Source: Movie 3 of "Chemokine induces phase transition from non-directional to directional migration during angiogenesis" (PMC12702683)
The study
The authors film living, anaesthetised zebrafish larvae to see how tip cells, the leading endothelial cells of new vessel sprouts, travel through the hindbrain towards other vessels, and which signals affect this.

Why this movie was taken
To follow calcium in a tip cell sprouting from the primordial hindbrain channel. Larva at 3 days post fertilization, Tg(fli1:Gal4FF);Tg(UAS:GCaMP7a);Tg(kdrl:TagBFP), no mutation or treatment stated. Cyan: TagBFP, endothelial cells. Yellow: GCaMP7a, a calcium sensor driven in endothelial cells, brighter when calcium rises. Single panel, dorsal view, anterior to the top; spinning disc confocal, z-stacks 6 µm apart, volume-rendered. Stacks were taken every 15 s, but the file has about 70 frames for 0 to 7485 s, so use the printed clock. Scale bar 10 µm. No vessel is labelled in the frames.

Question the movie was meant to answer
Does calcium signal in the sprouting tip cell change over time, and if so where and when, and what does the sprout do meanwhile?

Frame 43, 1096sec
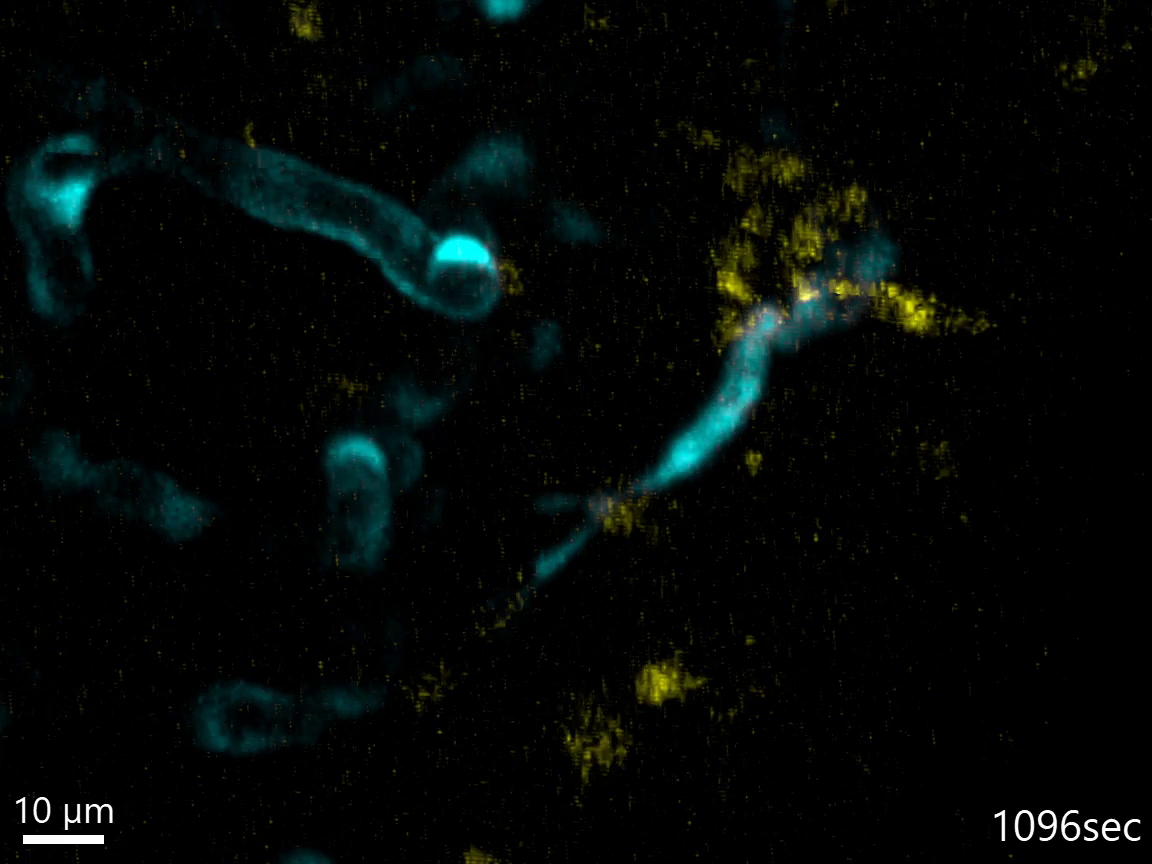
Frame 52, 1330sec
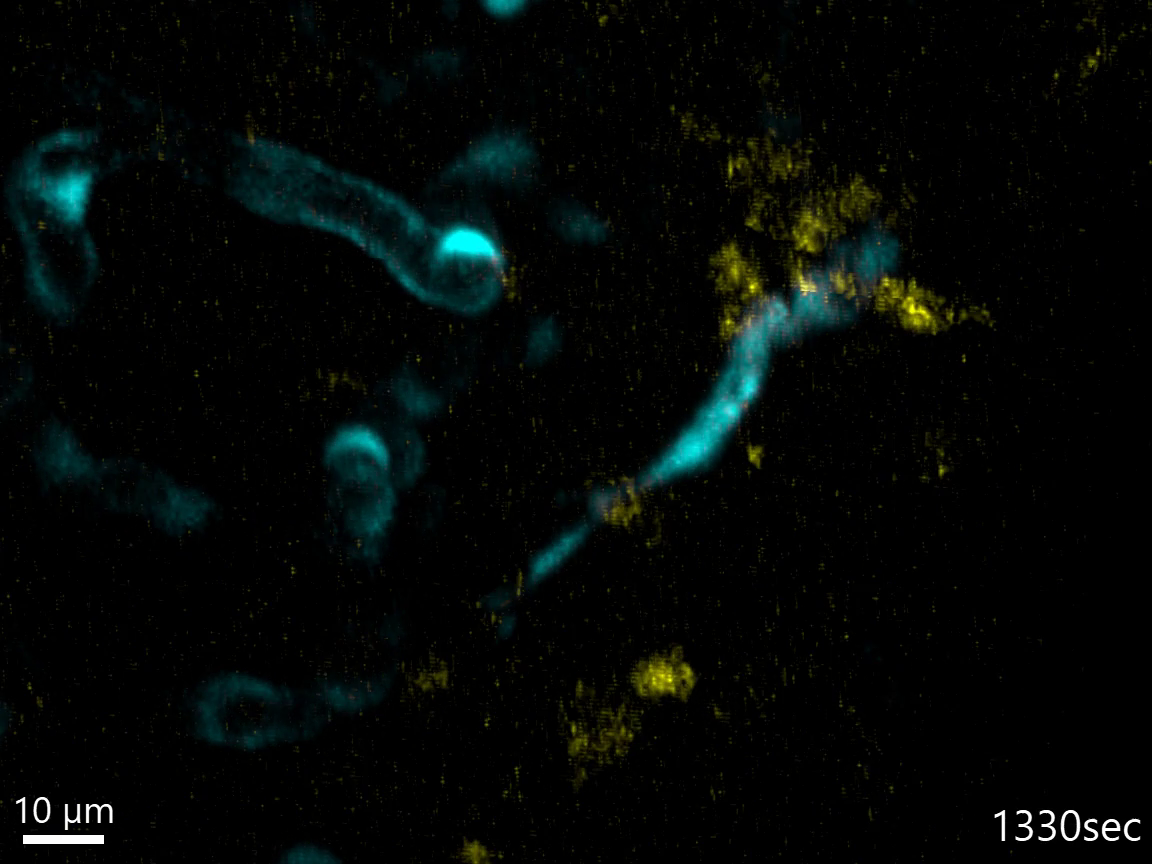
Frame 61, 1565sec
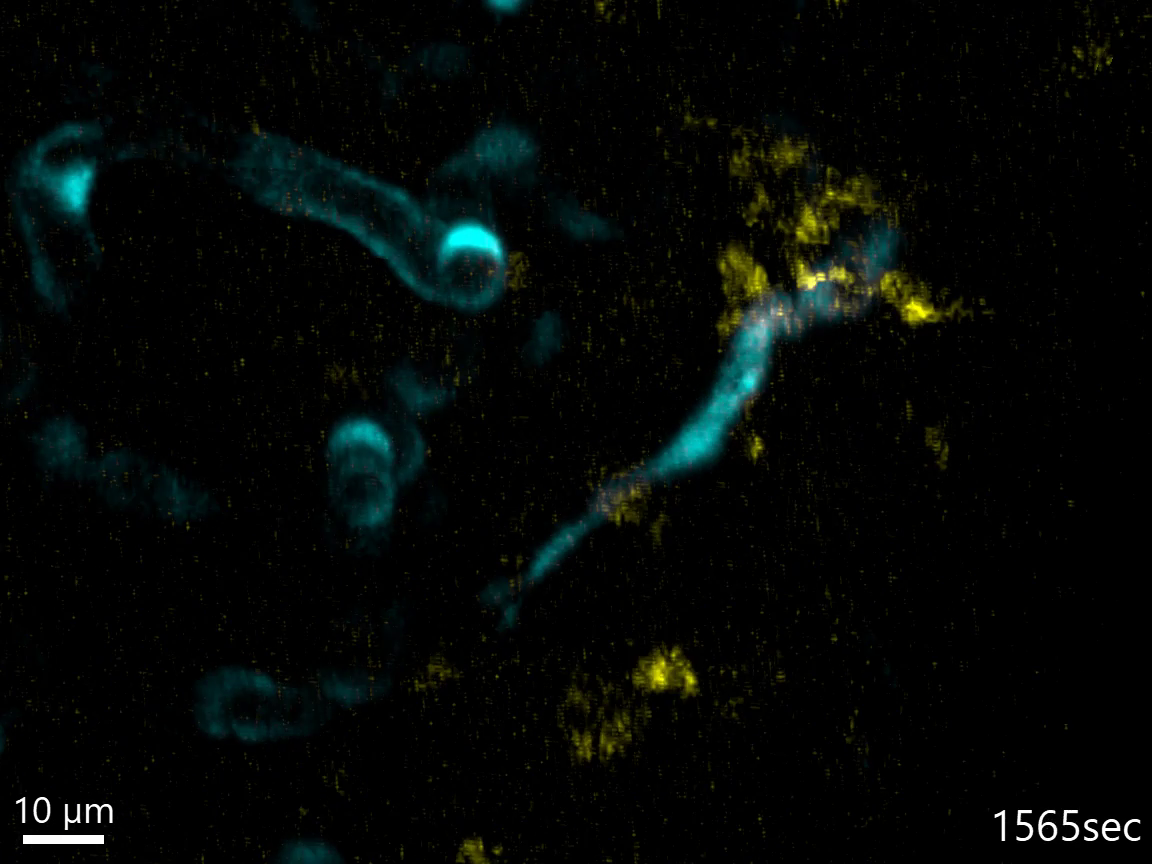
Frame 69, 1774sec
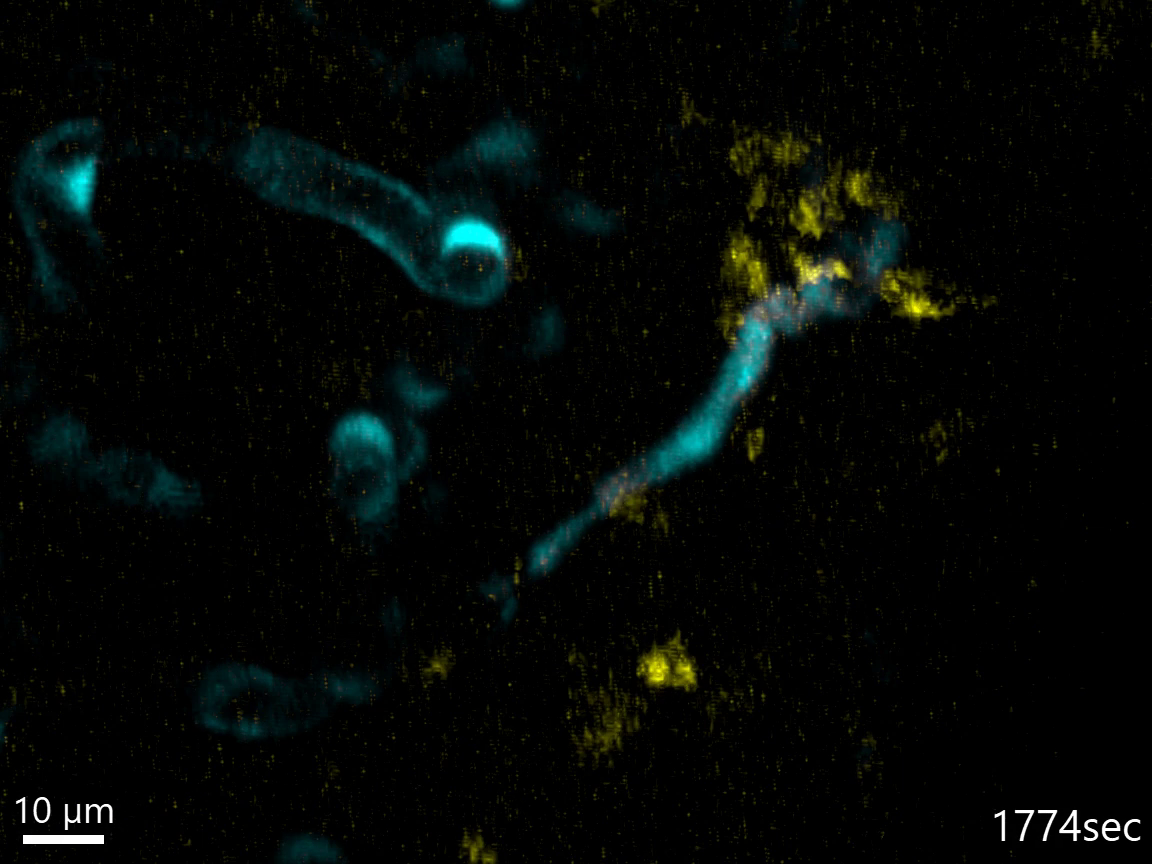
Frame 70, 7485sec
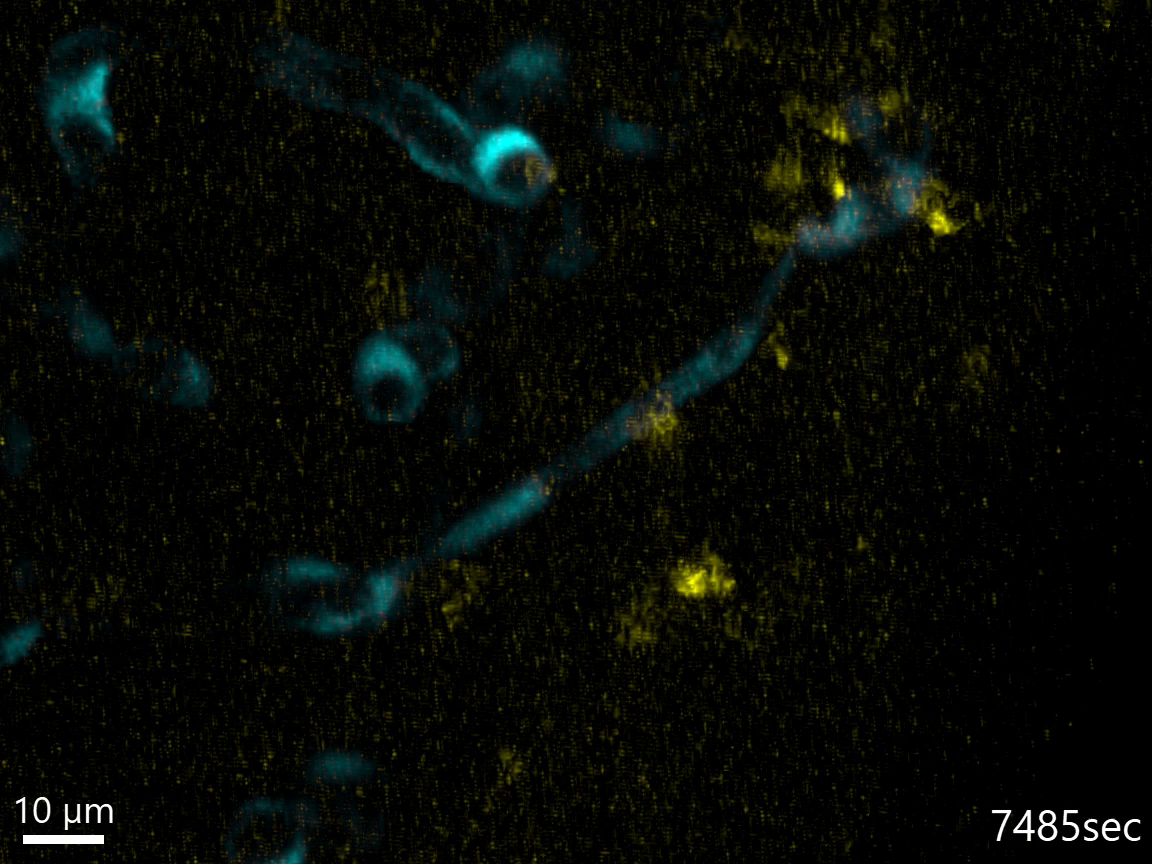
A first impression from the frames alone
The one whole-cell calcium rise is strongest at the far end, which does not fit a simple base-to-tip relay. Seen: the base peaks at 1513 s (from the notes). In frame 60 the base has mostly cleared and the tip cell lights from bend to tip. GCaMP7a relative to TagBFP looks highest in the thin branch farthest from the base and weakest in the thick shaft nearest it. Inference: calcium spreading forward from the bend should usually be strongest near the bend, so the event may have started at the front and spread back, or entered all over the membrane, with thin parts gaining most per volume. A forward wave already decayed in the shaft is also possible.

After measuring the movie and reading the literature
Whole-cell calcium flash looks brightest near vessel tip
Once in this movie calcium rose through a whole growing vessel-tip cell, and relative to the cell marker it looked strongest in the thin front branch, but that branch reached the same level on its own in two other events, so the pattern does not show where the rise began.

The main limit comes first: which end of the cell rose first cannot be tested here. The file steps by 26 s, the authors give about 20 s per oscillation, and the event fills one frame of one cell.

The event is real. The base peaks in frame 59 and has largely cleared in frame 60, when shaft, branch and tip processes light together; by frame 61 they are near baseline. The mid shaft lights in 1 of 69 frames. Registration and empty background are steady; static patches brighten by 12-21%, far too little to explain it. Calcium signal relative to the cell marker is 0.23-0.50 in the shaft and 1.36-1.62 in the branch. The reader's description needs one correction: the shaft is weakest just before the fork, not nearest the bend, so the profile falls and then jumps. Signal per unit length is similar in shaft and branch, so the branch's small marker signal makes much of the contrast.

Does a front-heavy ratio locate the start? The best available comparison is with other events in the same branch. It exceeds the shaft in 5 of 5 events, and in 2 of the 4 front-local ones it reaches the frame-60 level: 1.52/1.25 in frame 27 and 1.00/2.00 in frame 66. The other two, frames 45 and 50, are much weaker (0.26-0.54), so this is not a fixed property of the branch. Still, the level in frame 60 is not special; the lit shaft is, at four to seven times its frame-66 brightness. Local entry, thin geometry, and sensor-to-marker balance remain untested causes. The dip before the fork may be the nucleus, as Fig. 4B suggests for another larva, but this movie has no nuclear marker.

Other evidence points both ways. Tip activity follows base activity best after one frame, which favours a relay, but p = 0.09 over all lags and some base flashes have no tip response. In trunk sprouts 91.6% of tip-cell oscillations were independent of stalk cells. In Movie 4 the base flashes at least six times with no whole-cell event and one faint tip rise.

The source already reports whole-cell and front-local oscillations in such cells. Fig. 4 and the graphical abstract show the front signals without a profile or origin; Fig. S4 was unavailable. What remains new is one along-cell profile. Fast imaging of several whole-cell events, with a nuclear marker, would settle the origin.

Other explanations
1. Front-started event spreading back, about 15%. For: ratio highest in front; the branch or side branch lights without the shaft in several other events. Against: shaft ratio lowest beside the fork (0.23) and higher toward the bend (0.50), unless the nucleus explains the dip; no frame catches a front.

2. Base-to-tip relay or forward wave, about 15%. For: the base peaks one frame earlier; shaft signal falls from 25-29 um to the fork; tip activity follows base activity best at +1 frame (r = 0.25; that lag alone exceeded all its circular shifts). Against: p = 0.09 over all lags; 5 of 7 tip onsets within 0-2 frames of the end of base activity, p = 0.10; both post hoc; base flashes such as frames 4 and 11 have no tip response.

3. Shaft rise plus independent local tip event, about 8%. For: two-zone profile, frequent local events. Against: needs the same frame by chance.

4. Motion, gain or splice artefact, about 2%.

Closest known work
Nearest, opened: PMC12702683 (the source). Same: same kind of cell and sensor, whole-cell and front-local oscillations. Left as new: only the along-cell ratio profile of one whole-cell event.

PMC4720519 (Yokota 2015, passages opened): trunk sprouts, GCaMP7a; 91.6% of tip and 78.9% of stalk oscillations independent of the neighbour. Differs: other vessel bed; no along-cell profile in the passages read.

PMC6374405 (tmem33, keyword passages opened): tip-cell oscillations linked to filopodia; no origin or profile in those passages.

Liu et al. 2020, cited by the source for local oscillations in retracting protrusions: not found in three searches, not read.

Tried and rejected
- My first draft said the branch ratio is the same whenever it fires. A per-event test with time-matched baselines narrowed this: branch above shaft in 5 of 5 events, but at the frame-60 level in only 2 of the 4 others.
- First axis missed the branch centre; replaced.
- dF/F not relied on: lower shaft and branch baselines are near the display floor.
- Fork zone rejected (static spot).
- Frame 27 as a second whole-cell event: rejected, mid shaft not lit.
- Base-to-tip lag: not significant over all lags.
- Gain, motion and background artefact rejected.
- First script failed on a missing module.

